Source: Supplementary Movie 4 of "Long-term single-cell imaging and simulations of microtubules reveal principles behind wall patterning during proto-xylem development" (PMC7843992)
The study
The authors film single epidermal hypocotyl cells of Arabidopsis seedlings forced to turn into proto-xylem, a water-conducting cell type that lays down a secondary wall. The switch is an inducible VND7 regulator, turned on with dexamethasone (10 µM, 3-day-old dark-grown seedlings). They measure cortical microtubule behaviour, which guides cellulose deposition, and use the measurements in computer simulations.

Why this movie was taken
It is one of four long recordings, each of a different induced cell, made at high time resolution to follow individual microtubule ends as well as the whole array. Microtubules carry a YFP-tubulin label (YFP-TUA5 in the paper, YFP-TUB in the movie description), shown in white. Single view, spinning-disc microscope. Images were taken every 5 s for about 5 min, repeated every 30 min, so the clock should jump between bursts; the file may hold only some of the frames. Printed clock 00:00:00 to 03:34:45. Filming typically began 6–11 h after induction; the exact time for this cell is not given. Scale bar 10 µm.

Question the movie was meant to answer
Does the arrangement of cortical microtubules change after induction and, if so, how, where and how fast?

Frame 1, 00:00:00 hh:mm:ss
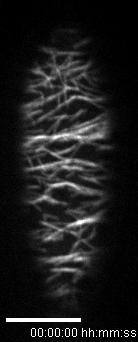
This epidermal hypocotyl cell is being driven by VND7 toward a proto-xylem fate it would not normally adopt, and its cortical microtubules appear to be at an early stage of that switch. These polymers lie just beneath the plasma membrane, where they are nucleated mostly from existing microtubules, grow and shrink at their ends, zip together at shallow encounters and are cut by severing proteins such as katanin. In other work they position and steer cellulose synthase complexes, so gathering them into bands prefigures the ribs of secondary wall that let a water-conducting cell resist collapse. The recording asks whether, where and how fast this array reorganises: in bursts for individual ends, over hours for the whole array.

At this point, YFP-tubulin shows a largely transverse but still loose array. Brighter cables cross the middle of the cell, probably bundles of several microtubules, yet thinner oblique ones bridge the spaces between them, and toward one end the filaments form a criss-crossed mesh. Spacing is irregular, and no regular series of bands separated by cleared gaps is present. The stronger bundles could be incipient bands or ordinary bundling; one frame cannot tell. The fading at the ends and flanks probably reflects the cell surface curving out of focus, not microtubule loss.

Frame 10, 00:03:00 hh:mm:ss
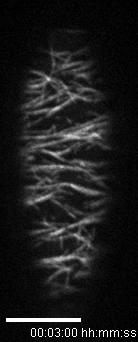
The cell is turning over individual microtubules within minutes while the array as a whole stays loose and mainly transverse. The clearest loss is between the mesh and the strongest mid-cell bundle, where several oblique microtubules shorten or vanish until only small remnants are left. Below that bundle, a steep bridge persists for over a minute and is then lost. Depolymerisation, perhaps helped by severing, would explain both losses; 20 s or more between these views is too coarse to separate them.

Gain occurs too: by 2 min a new oblique microtubule crosses the formerly open space below the arched bundle, so gaps are not yet reliably kept clear. The strong bundle itself loosens on one side into thinner, separate strands, suggesting that its members come and go independently. Some general dimming may be bleaching, but bleaching would not split a bundle. Ordinary turnover could account for all this, so band formation is not yet shown.

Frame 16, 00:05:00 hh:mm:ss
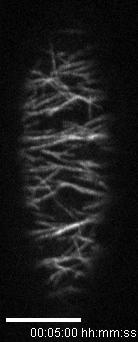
Assembly and loss continue side by side, so some bundles hold or strengthen while the spaces between them are still being crossed. Between the arched bundle and the transverse bundle above it, an oblique microtubule lengthens over about a minute until it meets the upper bundle, and it is still there at 5 min. Polymer growth explains this better than drift, because the neighbouring bundles barely move. A steep bridge also appears late at one flank, spanning the gap between the mesh and the strong mid-cell bundle, an area that had lost microtubules earlier.

Below the arch, the oblique microtubule loses its contact with the bundle by about 4:20, yet a faint filament spans the gap again at 5 min, through regrowth or a new polymer. The next bundle down becomes brighter and more continuous despite general dimming, probably because microtubules were added or zippered together. The strong mid-cell bundle keeps a compact core as its outer strands thin, so the earlier loosening did not disperse it. Local bundling is evident, but regular bands are not.

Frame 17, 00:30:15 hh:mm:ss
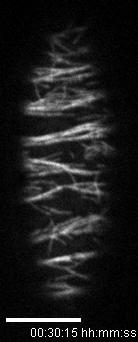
The cell has shifted from a loose transverse array toward a banded one: within about 25 unrecorded minutes, its microtubules have gathered into some seven or eight transverse bands, roughly 3–6 µm apart. The strong mid-cell bundle is now a broader band of near-parallel strands, splayed at one side. The gap above it is largely clear, and most of the oblique network just below is gone except for a tangle at one flank. Because bands gain while gaps empty, bleaching or refocusing alone cannot explain the pattern. The shift is only part-way: the share of the cell's length nearly free of microtubules is about 40%, against 30% at 5 min.

Selective loss in gaps, by more frequent shrinkage or severing, together with nucleation from existing bundles, probably concentrates polymer in bands; sideways gathering is also possible, since this step was not filmed. Several bands lie near earlier bundles, so some of those were plausibly precursors. Clearing is uneven: toward the other end, thin oblique microtubules still bridge neighbouring bands, and some bands remain tilted or forked.

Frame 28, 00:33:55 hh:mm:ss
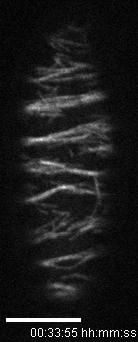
The new bands hold their positions while the cell is still clearing the spaces between them: the share of its length nearly free of microtubules rises from about 40% at 30:15 to 44% by 32:35, faster than in the first five minutes, so the pattern is still being made. Below the strong mid-cell band, a short microtubule projects into the gap at 30:55 and is gone 40 s later; another appears around 32:15–32:35 and also fails to persist. A bridge lower down disappears within 40 s, and the mesh arching over the next band up largely clears. New polymers still enter gaps but rarely survive, supporting selective loss there, by shrinkage or severing.

The exception is a steep flank bridge, which extends past one band and reaches the next by 32:35, probably by end growth, and is still there at 33:55. The flank tangle meanwhile condenses into a short transverse bundle, and one forked band becomes nearly single-stranded. Bands also remodel internally: one strand shortens from an end, and a bundle near the cell's lower end opens into a loop. General dimming, possibly bleaching, makes faint losses less certain.

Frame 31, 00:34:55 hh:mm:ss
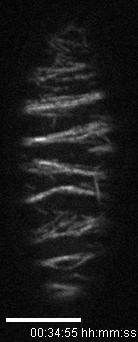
The bands hold while the cell dismantles most of its longest inter-band bridge, so even a microtubule that spans a gap does not last. The steep flank microtubule reached across two gaps at 33:55. By 34:15 it is interrupted in the lower gap, leaving a faint piece near the next band, and that piece is gone by 34:35. A break partway along suggests severing followed by depolymerisation, although shrinkage or a segment leaving focus could look similar at 20 s spacing. Only the part between the upper two bands survives, ending just past the arched band, where contact may stabilise it.

A short fragment below the splayed mid-cell band also disappears by 34:35, while another short microtubule becomes clear in the gap above that band by 34:55. A thin oblique strand now links the splayed band to the condensed flank bundle. Gaps are thus still being invaded, but clearing is ahead: nearly half of the cell's length, about 49%, is now almost free of microtubules.

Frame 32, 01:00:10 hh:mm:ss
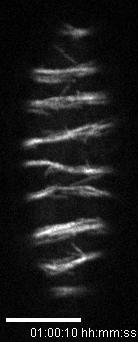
Over about 25 unrecorded minutes the cell has sharpened its pattern rather than redrawn it: the bands sit almost where they were, but their microtubules are more tightly aligned and the gaps are emptier. The criss-crossed mesh below the arched band has become a compact band of near-parallel strands. The loop nearer the lower end has closed into a single tilted band, and the loose mesh at the upper end is reduced to a small transverse patch beyond a nearly empty gap. About nine bands are now visible, counting the faint end ones.

The splayed band has narrowed and the flank bundle below it is gone, lost or absorbed. The remaining steep bridge also failed to last, so contact with the arched band gave no lasting stability. Loss of misaligned polymers plus growth or nucleation along bands would fit. Brighter bands may partly reflect recovery from bleaching, but that cannot explain the realignment. A few oblique microtubules still enter gaps, so clearing remains active.

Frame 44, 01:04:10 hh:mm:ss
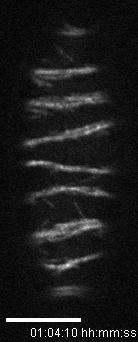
The cell keeps its bands in place while individual microtubules turn over, and the gaps are still being seeded from the bands' edges. From one spot on the broad band third from the lower end, a microtubule grows to about 1.7 µm by 02:30, shrinks to a stub by 03:10, then one grows out again at the same angle to about 2.3 µm by 04:10, at roughly 1.5–2 µm/min, without crossing the gap. Rescue of a single plus end or repeated nucleation at one site would fit. In other work γ-tubulin complexes nucleate such branches from existing microtubules, mostly at about 40° (PMC8211667); the origin here is hidden in the band.

Loss continues alongside. The oblique bridge just above the arched band shortens and fades almost completely, a branch from the band nearest the lower end patch is gone by 02:10, and a strut present at 03:30 has vanished by 04:10. Clearing is not uniform, however: beside the upper end patch, an oblique microtubule about 3.5 µm long lies in the gap for all four minutes and hardly changes length. Meanwhile the arched band, interrupted and split early on, becomes a single continuous band by about 02:50, probably by growth along it and zippering. That gain stands out despite overall dimming, probably bleaching.

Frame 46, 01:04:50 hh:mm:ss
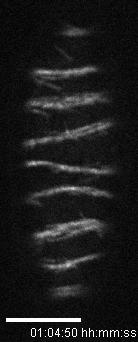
The cell keeps its bands fixed while microtubules at their edges enter and leave the gaps. The angled microtubule on the broad band third from the lower end, about 2.3 µm long at 04:10, retreats from its free end to about 1.6 µm at 04:30 and 0.8 µm at 04:50, its base still at the band. That end-on loss needs no cut along its length. The same free end had been growing outward over the previous minute, so it is most likely a plus end that switched to shrinkage. At about 2 µm/min, its average retreat is much slower than plus-end shrinkage measured in Arabidopsis cotyledons, about 19 µm/min (PMC5443160), so pauses or brief rescues may be hidden between the 20 s views.

Meanwhile, a side strand from the band nearest the upper end patch lengthens by more than 1 µm into its gap, and the long tilted band puts out a short new spur. A fragment below the arched band disappears. The long oblique microtubule beside the upper end patch is still there, only slightly shorter. No gap is newly bridged, so at this stage entry and loss roughly balance.

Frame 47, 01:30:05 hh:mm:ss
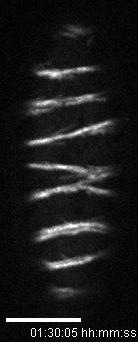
Over 25 unrecorded minutes the cell keeps all nine bands close to their earlier positions, but it has now joined two of them. Microtubules along one half of the arched band no longer all follow its curve: many continue obliquely across the gap, about 4 µm, and meet or cross the next band up, while a separate arm still runs along the old path. This bridge is nearly as bright as a band, so it is probably a bundle rather than one stray polymer. Stiff microtubules growing straight off the curve, then recruiting others by zippering, would explain it; sideways movement of existing strands is also possible. The upper band frays beyond the junction, suggesting mixed alignment there.

Elsewhere pruning continues: the side strand near the upper end and the angled microtubule on the broad third band are gone, and several bands are more compact. Brightening may partly reflect recovery from bleaching. Banding therefore remains locally correctable or error-prone, and whether this link lasts is open.

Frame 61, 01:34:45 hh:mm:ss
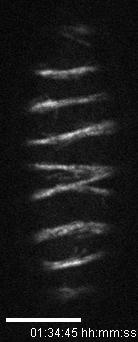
The cell is consolidating the link between its two joined bands rather than pruning it: for over four minutes the bridge holds and becomes straighter and narrower, outlasting individual microtubules that entered the gaps earlier. The arm along the arched band's old path thins unevenly, and its connection to the band is faint by 34:05. The upper band also loses most of the strand that curved down into the junction and now runs nearly straight, so the crossing gives way to two bands converging at one flank. Selective loss of bent or discordant microtubules, with growth and zippering along the bridge, would fit; sideways shifts of strands could contribute.

The broad third band loosens from compact parallel strands into a coarser mesh, which general dimming, probably bleaching, would not produce alone. Elsewhere, a spur from the second full band is seen at 34:05 and lost by 34:45, while tiny fragments appear beside the band nearest the lower end patch. Gap clearing evidently acts more readily on lone microtubules than on this bundle.

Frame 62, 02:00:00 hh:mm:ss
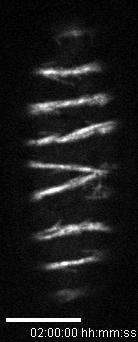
Over 25 unrecorded minutes the cell has consolidated the link between its two joined bands. Both are now compact and converge in a clean V, the upper one tilting down to meet the bridge near one flank. The arm on the arched band's old path has broken down into a faint tangle of short, crossed microtubules, with a thin strand running to the apex. Selective loss of that arm, with growth and zippering along the bridge, would fit; the tangle could be remnants or new, unaligned polymers. Protoxylem elsewhere makes both ring-like and helical thickenings (PMC9065968), so such a junction, if it lasted, might turn separate hoops into a continuous or forked rib, but wall is not visible here.

The other bands stay in place but still remodel. A slight irregularity in the long tilted band sharpens into a step between two offset segments, suggesting that sub-bundles tighten semi-independently. The broad third band changes from a mesh into distinct strands that split toward one flank. The second full band becomes brighter and fuller at its far end, though recovery from bleaching may contribute.

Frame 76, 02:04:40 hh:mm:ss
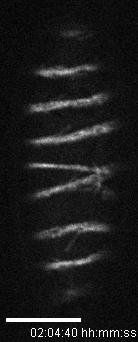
The cell keeps its bands in place while gap microtubules run through a whole life cycle in minutes: entry, crossing, loss. Between the first two full bands below the upper end patch, microtubules project from the upper band by 01:00, and three are present by 01:40. One, nearer one flank, reaches the second band by about 02:00–02:20, yet by 02:40 only a stub at the upper band remains; loss from the far end fits plus-end shrinkage. Toward the other flank, a second changes its slant between views, either swivelling about its base or being replaced, and spans the gap at 02:20. By 02:40 its upper end is free, and it shrinks toward the second band beside another fragment until the gap is empty at 04:00. Release at the base would fit; in other work katanin cuts daughter microtubules from their nucleation sites (PMC8211667). Reaching another band protected neither.

Near the end, a microtubule below the broad third band grows from about 1 to 2.6 µm in 40 s. The tangle beside the V shrinks while its apex frays and a steep strand crosses it, so the junction persists but is still being remodelled. The step in the long tilted band smooths out, so that offset was transient. Overall dimming is probably bleaching.

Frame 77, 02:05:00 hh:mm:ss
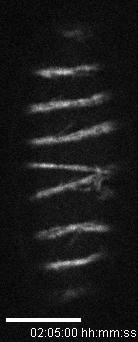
The cell withdraws part of the microtubule that had just entered the gap below the broad third band, while the bands stay put. About 2.6 µm long 20 s earlier, it now reaches only about 1.6 µm from the band. The free-end side is lost, at about 3 µm/min averaged over the interval. That is the end that had just been growing, so plus-end catastrophe fits best, though severing with loss of the outer piece, or part of the filament leaving focus, is possible; shrinkage may also have begun partway through the interval and run faster.

Above the long tilted band, a faint fragment now shows as a thin oblique strand about 2 µm long that reaches back to the band. It probably grew as an angled branch or was partly hidden before; it is too faint to tell. Beside the V, the tangle still contains short crossed strands, so the junction is not yet tidied. Gaps thus appear to stay clear because entrants are short-lived, not because entry stops.

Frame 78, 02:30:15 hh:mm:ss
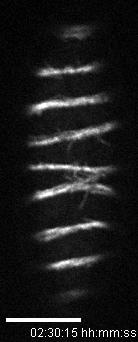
Over 25 unrecorded minutes the cell has rebuilt the arm of its arched band without yet giving up the link. The arched band again curves across to the flank near its old path, where only a tangle of short, crossed microtubules lay before. The upper band now runs nearly straight to its own end. The link is looser but still present: oblique strands run from the arch's apex to the upper band, and crossed microtubules fill the roughly 2 µm of space between the two bands. The tangle probably supplied polymers or nucleation sites for the rebuilt arm, which then grew and bundled while some bridge microtubules were lost; sideways shifts could contribute. A retained cue at the old band site, such as membrane domains or early wall, is possible but not visible.

The broad third band has tightened, and the other bands hold their places. Recovery from bleaching may explain some brightening, but not this rerouting. New thin microtubules, about 2 µm long, enter the gaps below the long tilted and arched bands, so entry continues.

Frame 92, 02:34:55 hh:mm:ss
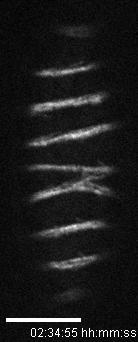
The cell clears stray microtubules from the gaps again within a minute or so, but it keeps the link between its two joined bands. The strand about 2.4 µm long below the arched band is down to a stub by 30:35, and those below the long tilted band are gone by 30:55. Losing about 2 µm in 20 s needs nearly 6 µm/min, compatible with plus-end catastrophe, though severing could contribute. Replacements are just as brief: one above the long tilted band is gone by 31:15, and another below the arched band, seen at 31:35–31:55, is gone by 32:15.

Between the joined bands, the crossed strands on the side away from the flank disappear by 31:55, while an oblique bridge from the arch's apex to the upper band persists through 34:55. Rebuilt arm and bridge thus coexist for the whole burst. Shared bundling or repeated nucleation at the apex may sustain both.

The rebuilt arm and the band nearest the lower end patch open into separate strands, which dimming, probably bleaching, may make easier to see but would not create.

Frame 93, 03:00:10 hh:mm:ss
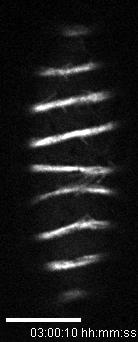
Over 25 unrecorded minutes, the cell has largely resolved the link in favour of two separate bands. The rebuilt arm is now a bright, compact continuation of the arched band, while the bridge survives only as faint haze and one short oblique microtubule below the frayed flank of the upper band. The coexistence of arm and bridge at 02:34:55 was therefore temporary, which weakens my idea that the apex sustains both. Preferential loss of bridge polymers, with growth and zippering along the arm, would fit. Return to nearly the original path favours a retained cue at the band site, perhaps membrane domains or early wall, though surviving microtubules could also have served as the template.

The arched band's other half becomes thinner and dimmer while most bands brighten, so recovery from bleaching cannot account for that contrast; local polymer loss or redistribution probably does. The broad third band bends, with a small tangle at its crest. Short microtubules, about 1 µm long beside the long tilted band, show that gap entry continues.

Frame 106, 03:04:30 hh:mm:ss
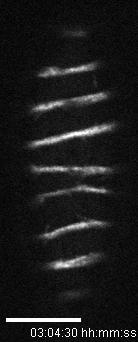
The cell clears the last bridge between its two joined bands and keeps every band in place, so pattern upkeep now includes removing a multi-strand link. The clearing is not steady. Faint strands still connect the arch's apex to the upper band at 00:50, thin out by about 01:10, then new or realigned strands form a crossed link again around 02:30–02:50. They shrink to a short strut by 03:10, and the gap is clear by 03:50. Repeated entry with successive depolymerisation, perhaps with severing, fits this better than one sudden break.

Below the long tilted band, a short microtubule grows from about 0.8 to 2 µm by 00:50, then shortens from its free end to about 0.6 µm between 01:10 and 01:30, roughly 4 µm/min, and is gone by 01:50. Its base stays at the band, so this is a plausible plus-end catastrophe on an angled branch.

The second full band thins locally from about 02:30, leaving a narrow waist by 03:10, about 30% as bright as the rest of the band. Bleaching dims all bands but would not produce this, so bands probably consist of overlapping shorter bundles. The crest tangle on the broad third band also smooths out. New faint strands in two gaps at 04:30 show that entry continues.

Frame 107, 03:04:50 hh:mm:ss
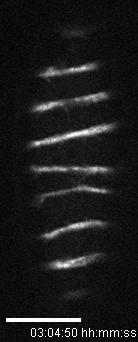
The cell holds every band in place while another set of gap microtubules turns over within 20 s. The two faint strands noted at 03:04:30, one between the first two full bands and one above the broad third band, are no longer visible. Each was only about 1–2 µm long, so rapid plus-end shrinkage could remove it in this time, though severing or loss of focus is possible for such dim polymers.

A new faint strand, roughly 1 µm long, now hangs below the second full band beside its narrow waist, probably an angled branch or a microtubule escaping the bundle where it is thinnest. The waist itself persists, so the thinning was not a momentary fluctuation. A weak signal also reappears between the arch's apex and the upper band, which hints that new polymers still enter the cleared link site, but it is too faint to call a rebuilt bridge.

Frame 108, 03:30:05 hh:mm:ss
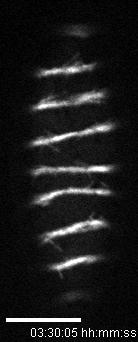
Over 25 unrecorded minutes the cell repairs the weakest part of its pattern while keeping all nine bands close to their earlier positions. The half of the arched band that had become thin and dim is now thick and about as bright as the rebuilt arm, and the sharp apex has relaxed into a smooth curve. All bands brighten, probably through recovery from bleaching, but this half gains far more than its neighbour, so polymer was probably added by growth, nucleation along surviving strands and bundling. The earlier thinning was thus reversible.

The link stays undone: only short, faint oblique strands occupy the gap above the rebuilt arm, none clearly crossing it. The second full band no longer has a distinct break but remains stepped, with a side strand peeling off one segment. The broad third band loses its smooth curve and splits into two strands near one flank. New strands up to about 2 µm long project from several bands, including below this one, so entry continues even in this mature-looking array.

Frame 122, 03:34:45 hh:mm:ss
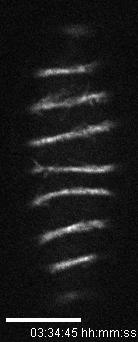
The cell ends the recording with all nine bands in place, still clearing the gaps by destroying microtubules soon after they enter. The strands below the long tilted and broad third bands are gone or reduced to stubs within 40 s. In the old link site, a steep microtubule spans from the upper band to the arched band between about 30:25 and 31:05, beside an oblique one, yet both are gone by 31:25. A short strand on the arched band at 31:45 is lost by 32:05, so the link is not rebuilt.

Several microtubules enter around the second full band at about 33:25. One grows at about 3 µm/min and by 34:05, nearly 4 µm long, spans to the long tilted band. By 34:25 it has lost its far part while its near part still lies by the second band, and by 34:45 it is gone. Loss from the far end favours plus-end catastrophe, though severing is possible. The second full band loosens into a mesh, and the upper joined band thins and frays near one flank, more than general dimming, probably bleaching, would produce.

Overall, banding was under way by half an hour and nearly complete by about 90 min; the cell then kept its pattern for two hours through continued turnover and local correction.

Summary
VND7 induction drives this cell to sort its cortical microtubules into bands, which in other work guide cellulose synthases and so predict the ribs of a xylem wall. At 00:00:00 the array is loose and mainly transverse, with many oblique microtubules, and turnover through 00:05:00 hardly bands it. By 00:30:15, after an unfilmed gap, bands have formed but spaces are still meshed; gaps clear visibly during the next five minutes. By 01:00:10 the bands are tighter, about nine in number, and remain near those positions to 03:34:45.

Upkeep is dynamic. Microtubules enter the gaps, probably often from band edges, and most are lost within minutes, even some that reach another band; one beside the upper end patch lasts at least 4 min 40 s. Several shorten from the free end, which fits plus-end shrinkage; others come loose at the base, perhaps by severing. Nucleation, growth and zippering probably maintain the bands. The cell also corrects larger errors: a bundle joins two bands by 01:30:05, coexists with a rebuilt arm through the 02:30–02:35 burst, and is cleared by 03:03:50. Dimming within bursts is probably bleaching; the realignment is not.

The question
Yes, the arrangement changes, from a loose transverse array to separate bands. The 00:00:00 and 01:00:10 frames show this clearly. Bands appear along the whole visible cell face, several near earlier bundles, but not at one pace: some regions remain meshed at 00:34:55 and are compact by 01:00:10. The share of the cell's length nearly free of microtubules is 26–30% in the first burst, rises from 40 to 49% between 00:30:15 and 00:34:55, and reaches 57–60% at about 1 h and 64–66% at 1.5 h, then stays near 67–73%. About half the change is thus done by 35 min and nearly all by 90 min. The study's three other long burst recordings band more slowly, over roughly 1.5–3 h, though start times after induction may differ.

The answer is partial. The first appearance of bands fell between 00:05:00 and 00:30:15, so its mechanism was not seen. Time since induction is unknown, no uninduced cell was followed for hours, and end dynamics were measured for only a few microtubules at 20 s spacing.

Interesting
1. The arched band returns nearly to its original path after its arm breaks down (02:00:00 to 03:00:10). The cell may retain a positional cue, such as membrane domains or early wall, although surviving microtubules could be the template. Confidence: high for the return, low for the cue. Test: depolymerise microtubules briefly with oryzalin, wash out, and compare band positions with and without cellulose synthesis inhibition.

2. The long-lived link forms across one of the narrowest gaps, about 3 µm against roughly 4–5 µm for most others. Closely spaced bands may exchange microtubules before clearing acts. Here the V resolves into two bands; in another induced cell of the study (Supplementary Movie 1) a similar V lasts over an hour and then merges into one band, so the outcome may depend on spacing. Confidence: low, two events. Test: relate gap width to bridge frequency, lifetime and outcome in many cells and simulations.

3. Reaching a neighbouring band does not protect gap microtubules: two spanning at 02:02:20 are lost from opposite sides, and ones spanning at 03:31:05 and 03:34:05 are gone within 20–40 s. Gap location may outweigh end contact; published protoxylem simulations form bands by raising catastrophe in gaps (PMC11811878). The long survivor beside the upper end patch shows the effect is not absolute. Confidence: moderate for the loss, low for the cause. Test: track ends with EB1 at 5 s or faster, with and without katanin.

